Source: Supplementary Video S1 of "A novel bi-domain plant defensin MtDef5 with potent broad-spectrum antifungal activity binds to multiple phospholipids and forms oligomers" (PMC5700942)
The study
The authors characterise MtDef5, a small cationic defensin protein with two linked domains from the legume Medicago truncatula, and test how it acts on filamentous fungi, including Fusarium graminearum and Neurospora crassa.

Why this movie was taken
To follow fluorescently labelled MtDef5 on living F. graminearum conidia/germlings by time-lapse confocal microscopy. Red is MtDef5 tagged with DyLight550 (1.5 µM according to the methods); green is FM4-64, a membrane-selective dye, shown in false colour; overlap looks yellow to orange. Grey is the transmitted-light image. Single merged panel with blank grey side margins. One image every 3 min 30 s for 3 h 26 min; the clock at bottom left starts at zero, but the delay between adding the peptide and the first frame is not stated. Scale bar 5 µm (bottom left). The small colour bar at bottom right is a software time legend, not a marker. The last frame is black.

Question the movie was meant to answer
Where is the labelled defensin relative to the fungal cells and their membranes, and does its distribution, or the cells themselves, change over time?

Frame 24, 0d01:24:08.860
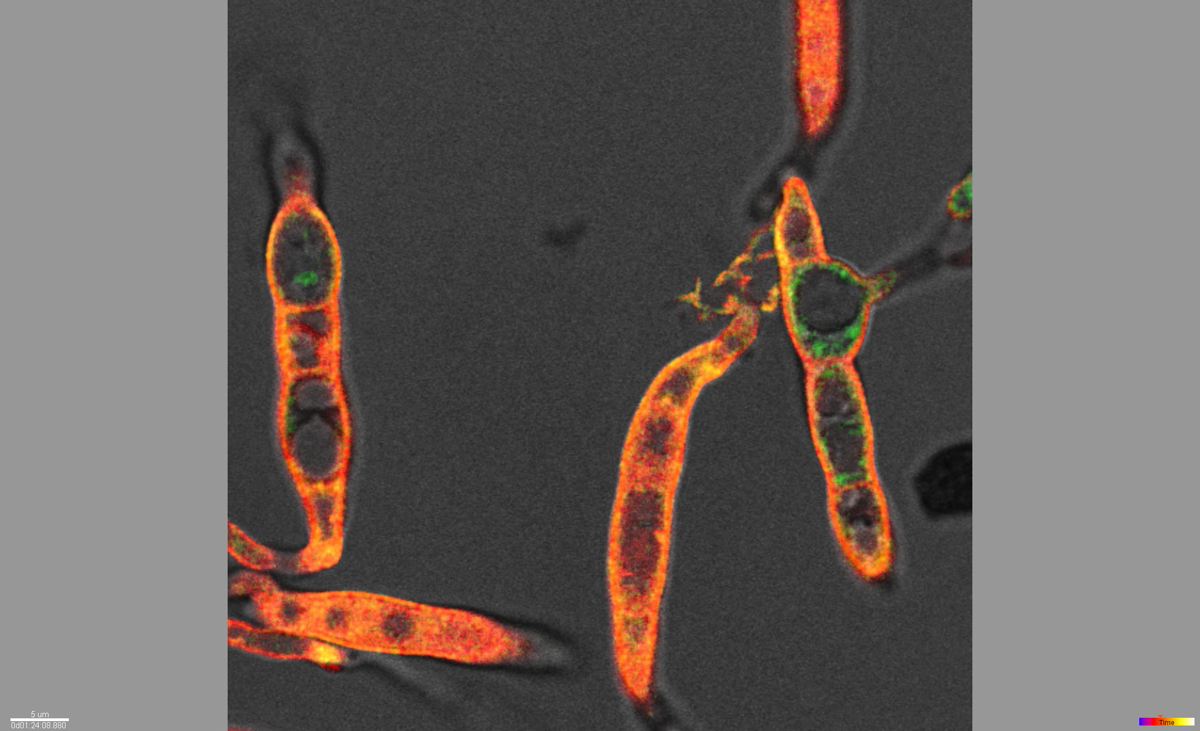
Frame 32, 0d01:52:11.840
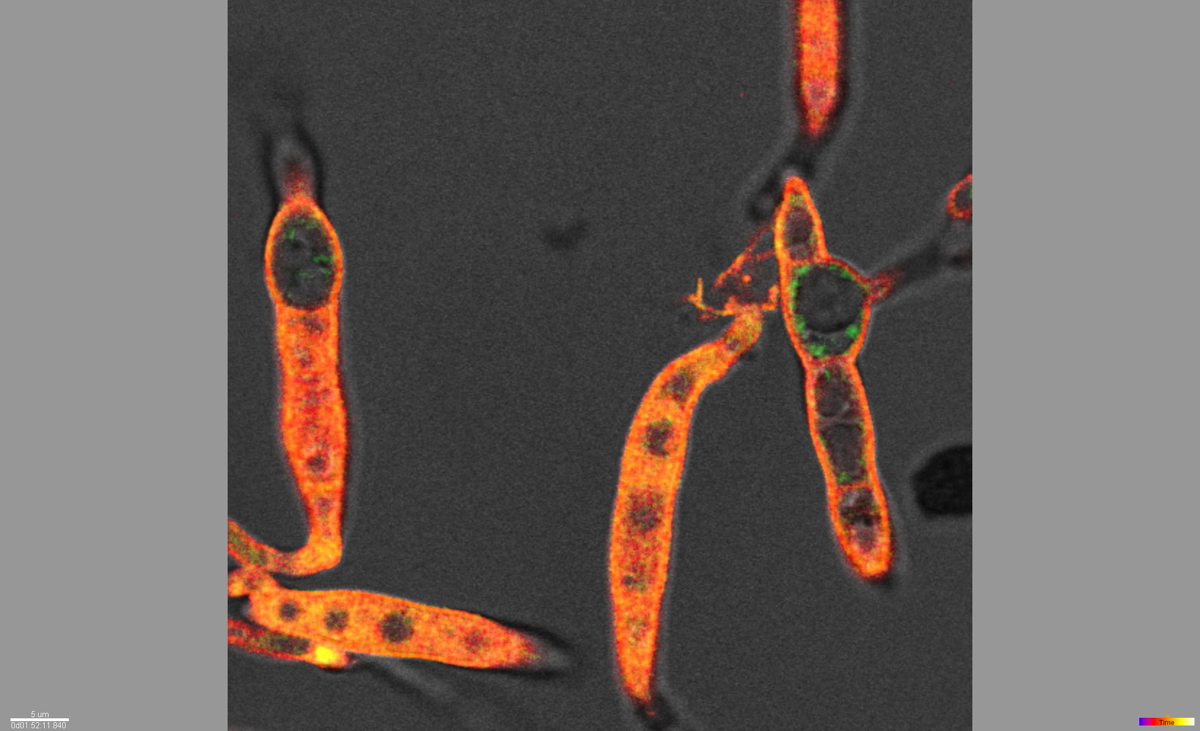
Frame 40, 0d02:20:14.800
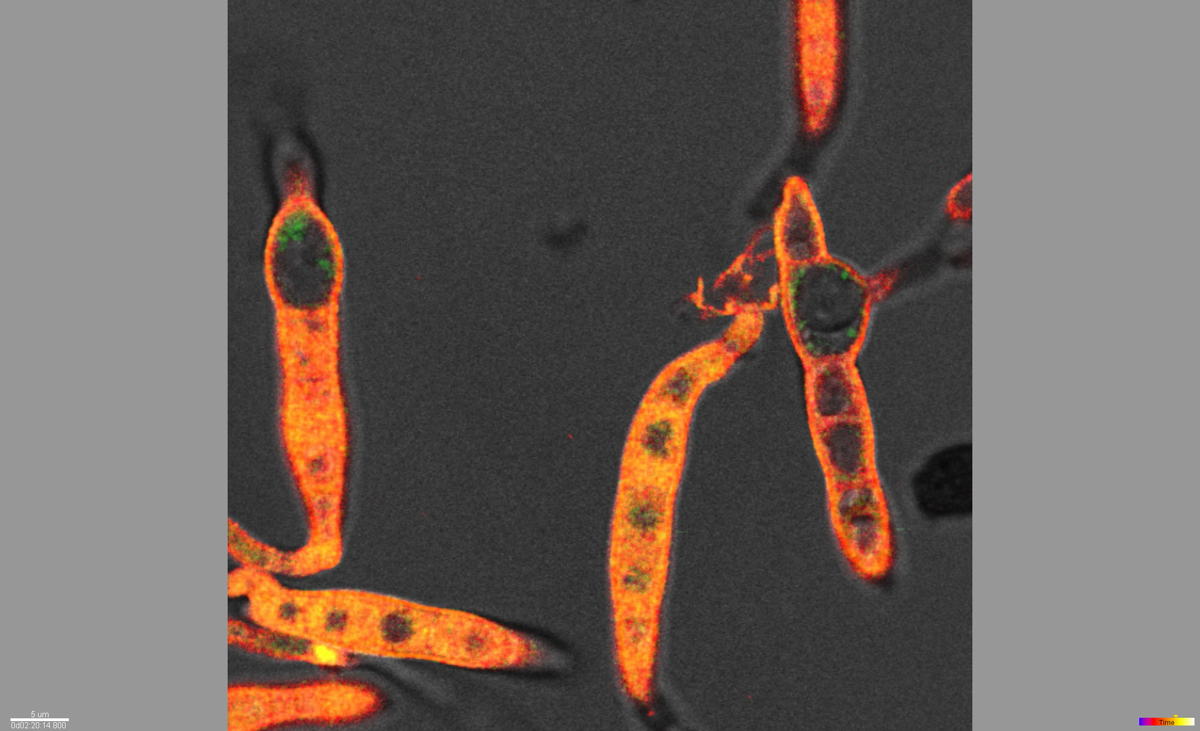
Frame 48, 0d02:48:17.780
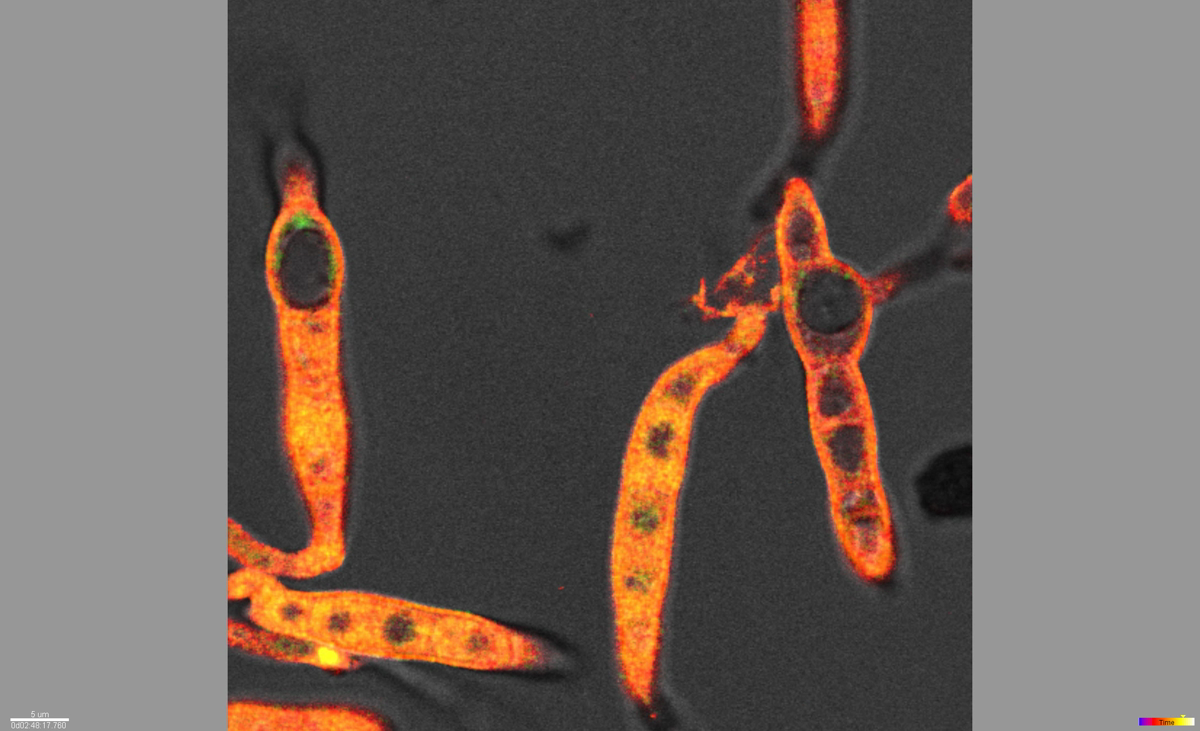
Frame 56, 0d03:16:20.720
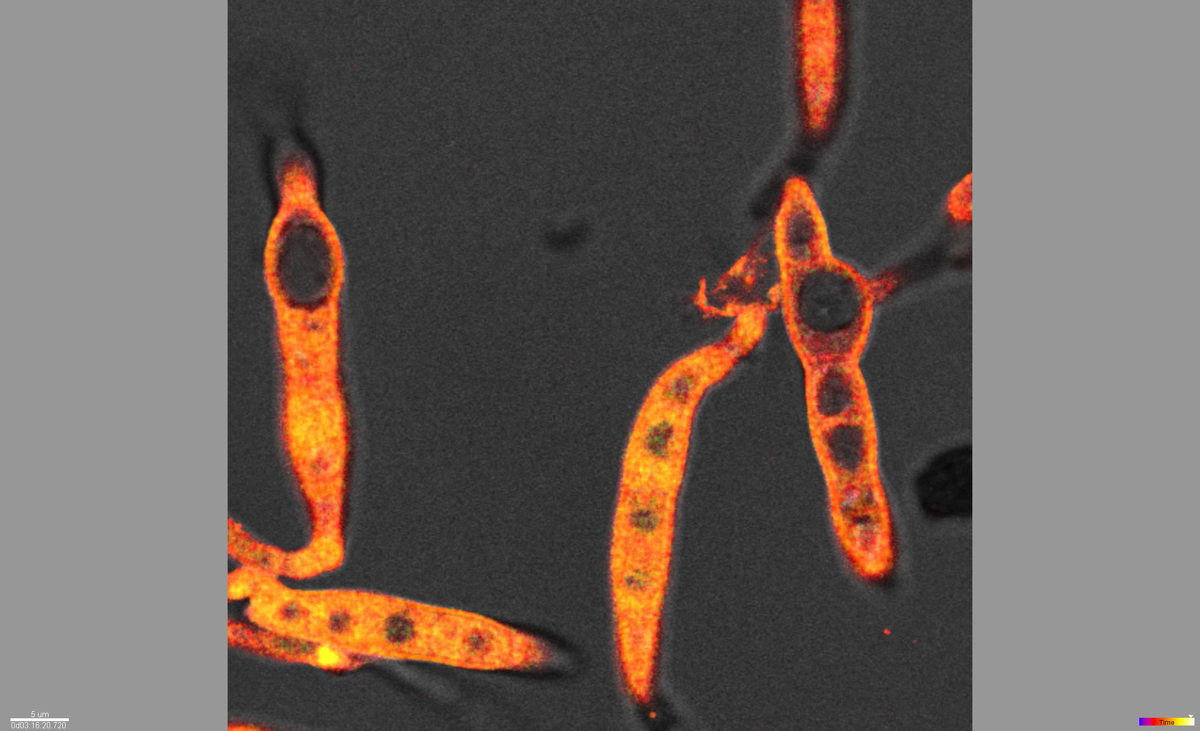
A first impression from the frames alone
Internal FM4-64 patches disappear at or just before MtDef5 entry, in both sudden and slow failures. Seen: bright FM4-64 patches are present in the lower conidium at frame 17 and gone where peptide fills it at frame 19. Patches fill the central middle compartments at frame 19 and are mostly gone at frame 22. The left third compartment's patch fades around frames 25 to 27 as peptide enters. The round compartment loses its patches around frames 42 to 45, as its slow leak begins. The left end compartment loses its last patch by frame 56, before peptide enters at frame 58. Inference: patch loss may mark collapse of energised endomembranes or escape of dye from them, so it could be a leading indicator of failure. Alternatives are displacement or quenching of dye by peptide or its fluorophore, or patches masked in the merged display. The left end compartment argues against simple masking because its patches go while the lumen is still mostly peptide-free.

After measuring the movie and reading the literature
Inner membrane dye vanishes around defensin entry
In one movie of Fusarium spores treated with a labelled plant defensin, bright patches of a membrane dye clearly fell in 9 of 10 compartments measured, but they clearly went before the defensin came in for only 3 of 10, and one of those by a single image.

The general claim, that loss of FM4-64 patches leads defensin entry, does not hold across compartments. Of ten measured in one movie, patches went first at every peptide threshold reached in three (Round, R2 and, by one image, LE), first or tied in one (R3), and in an order that depended on the threshold in two (L2, L3). In two (CenUp, CenLow) loss and entry shared an image, in one (LowMid) they shared it or peptide came slightly first, and one (LowR) could not be scored. No dye-only or unlabelled-peptide movie exists to test the cause.

The loss itself is real. FM4-64 enters from outside and comes to mark internal membranes. The transmitted image is grey, so subtracting blue recovers both dyes. In fixed patch pixels, green fell below 60% of reference in nine of ten compartments. In LowMid it fell from 81 to 25 between 56 and 60 min as peptide rose from 31 to 109. Transmitted texture broke in the same interval there and in CenLow, which fits the vacuole burst that the authors describe. With 3.5 to 7 min gaps, no order can be given for these sudden failures.

The long leads all come from one conidium. In Round's crescent, green faded from 45 to 11 between 56 and 144 min while peptide moved only from 33 to 40; peptide then climbed, yet the vacuole still excluded it at the end. Focus measures stayed steady, and LE brightened as Round faded, so neither gross defocus nor uniform bleaching suffices. But wall green in this conidium also fell from 80 to 57 during the fade, and internal texture drifted, so local dye loss or movement remains open. LE's drop from 45 to 5 came one image before its flood, but followed a small peptide rise some 46 min earlier.

The N. crassa movie does not repeat the effect: 0 of 1. Dye graininess mostly persists through entry, apart from a brief dip in one neck and an unexplained loss at one tip.

Figure 4A plots the same cells with separate FM4-64 panels, granular and later uniform or empty; the text passages read do not discuss this. Figure 5 and Supplementary Figure S3 contain no FM4-64. In Candida, FM4-64 dissipating with a frog peptide analogue was read as internal membrane damage.

Seen: patch loss near entry. Inferred: internal membrane breakdown or dye dispersal. Untested: energised-membrane collapse and any causal or predictive role. This is a new case of a known kind.

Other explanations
1. Masking in the merge: about 5%. Against: unmixed green falls, walls carry both colours, and separate panels agree.

2. Displacement or quenching of FM4-64 by peptide or its fluorophore: about 20%. For: loss and entry share an image in CenUp, CenLow and (at most thresholds) LowMid, and weak red precedes loss in L2, L3 and LE. Against: green later climbs in peptide-filled lumens (LowMid 25 to 93) and remains on peptide-rich walls. DyLight bleed-through may contribute to the climb, since both dyes are excited at 550 nm, and red clipping prevents a ratio test. Unlabelled MtDef5 would be needed.

3. Bleaching, ordinary trafficking or patches moving out of plane: about 20%, and the strongest rival for the long leads. For: smooth declines in one conidium, a simultaneous 80 to 57 fall in its wall green, drifting texture, no dye-only control. Against: LE brightens while Round fades, focus measures are steady, and LE loses its cap in one step.

4. Sampling or threshold illusion of a lead: excluded for Round and R2 at every threshold reached, not for R3, L2 or L3; LE's lead is only one image.

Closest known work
Nearest: PMC9599520 (opened at passages). In Candida albicans treated with the frog peptide analogue TB_KKG6K, FM4-64 is not retained in membranes, moves to prevacuolar compartments or cytoplasm, and at the higher dose dissipates through the cell with the peptide, read as damage to cell and internal membranes. Same: loss of FM4-64 compartmentation with peptide entry. Left as new here: the defensin and fungus, compartment-by-compartment timing, and a possible lead in 3 of 10 compartments.

PMC5700942 (source, opened): same cells; vacuole burst reported, patch loss plotted but not discussed.

PMC5872323 (opened at passages): NaD1 endocytosis in Candida; no FM4-64 passage found. PMC3549957 (opened at passages): PAF26 endocytosis before killing; FM4-64 loss not found. PMC3853197 and PMC12108439: search openings only, not opened.

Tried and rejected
Merge masking was rejected by unmixing and by Figure 4A's separate panels. Uniform bleaching as sole cause was rejected because LE rises while Round falls. Gross focus loss was rejected by steady contrast and edge sharpness. Green-dominant area was set aside because it depends on red by construction; fixed-pixel traces with four red thresholds replaced it. That replacement removed the claimed lead in L2 and L3. The green-to-red ratio could not test bleed-through because red clips. Not possible here: dye-only control, unlabelled peptide, raw unclipped channels, organelle or energy reporters.

